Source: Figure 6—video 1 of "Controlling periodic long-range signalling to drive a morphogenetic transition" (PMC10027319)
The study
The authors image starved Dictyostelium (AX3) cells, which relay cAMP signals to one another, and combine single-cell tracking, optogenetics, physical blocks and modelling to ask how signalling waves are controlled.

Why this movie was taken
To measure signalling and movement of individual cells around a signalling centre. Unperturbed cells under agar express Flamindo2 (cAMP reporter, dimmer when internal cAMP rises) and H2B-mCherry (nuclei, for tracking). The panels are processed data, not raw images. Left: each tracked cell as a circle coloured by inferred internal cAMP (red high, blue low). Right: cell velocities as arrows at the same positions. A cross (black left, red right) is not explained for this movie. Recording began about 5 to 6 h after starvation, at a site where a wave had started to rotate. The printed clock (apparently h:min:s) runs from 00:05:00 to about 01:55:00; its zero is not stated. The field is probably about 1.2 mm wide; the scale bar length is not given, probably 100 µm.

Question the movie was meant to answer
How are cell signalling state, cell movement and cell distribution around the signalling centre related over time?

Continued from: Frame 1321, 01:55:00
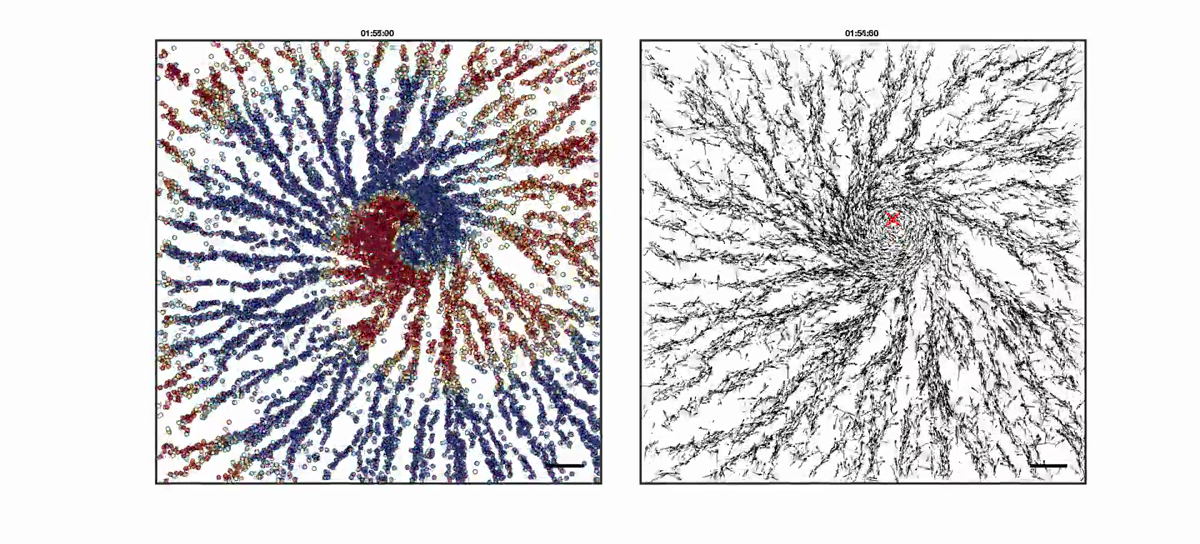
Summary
Starved cells relay cAMP as an excitable sheet: each fires for about 1.5 to 1.7 minutes, excites its neighbours, shuts down and recovers. The wave rotated clockwise throughout. At first its tip circled a core about 200 µm across while cells stayed evenly spread (00:05 to 00:26).

Laps took about 5.5 minutes at first, 4.9 by 00:26, 4.5 by 00:45, 4.1 by 01:04 and about 3.65 by 01:25, then stayed at 3.6 to 3.9 to the end. The tip's loop shrank to about 140 µm, 110 µm, 70 µm and finally 50 to 65 µm. Outer fronts slowed from about 300 to 185 µm per minute by 01:25, then recovered slightly to about 210, so the spiral wound up tightly.

Cells first moved by circling the core counterclockwise, against the wave, at about 1 µm per minute early and 3 to 4 later. Inward drift in the outer field began later and grew from about 0.3 to over 4 µm per minute. Cells formed a ring around a sparse centre by 01:04, then radial streams by 01:23, then a filled, crowded disc about 300 µm across.

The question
The movie answers much of this. Organised rotation comes first (00:05 to 00:09), stronger and better-aligned movement next (00:26 to 01:04), and streams and a disc last (01:23 to 01:55). Within each lap, cells move toward the oncoming wave as it arrives and slow after it passes, without on average turning back in the outer field. As cells gather, the tip's loop shrinks and the spiral tightens.

Cause is not established by this movie. Most of the shortening precedes streams, and laps level off while gathering continues, so density alone does not set the period. In the study's agarose-block movie, laps shortened from about 5 to 3.8 minutes although the tip's loop stopped shrinking by about 00:50. Core contraction is therefore not needed for the later shortening. Developmental changes in recovery, involving receptors, ACA or phosphodiesterases, are a likely driver. Periods are also known to fall during aggregation in other work (PMC6478855).

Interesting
1. Lap time levels off near 01:25 and even lengthens slightly, while streams thicken. Pulses shorten little, so the quiet interval takes most of the change, from nearly 4 to just over 2 minutes. Recovery may have reached a minimum. The plateau is clear, and a repeat movie from the study levels off near 3.5 minutes at about 01:20; its cause is uncertain. Test: deliver paired optogenetic cAMP pulses at successive ages and densities, and measure the shortest interval giving a second response.

2. The centre is hollow relative to its ring from about 00:45 and refills by about 01:25. The hollow stays when followed around the moving core, so drift does not explain it. Cells chasing a front that circles the core may be carried around it until the loop becomes small enough to let them in. The hollow is clear and the mechanism a guess. Test: hold the tip's loop at different sizes with blocks or light, and measure the ring's radius.

3. Early fast movement clusters near the tip although the wave crosses distant cells too. Fronts within 150 µm of the core travel at about half the outer speed, so core cells may sense a rising gradient for longer, or may simply be more sensitive. The clustering is clear and its cause speculative. Test: compare cell speeds under imposed waves of equal period but different front speed.

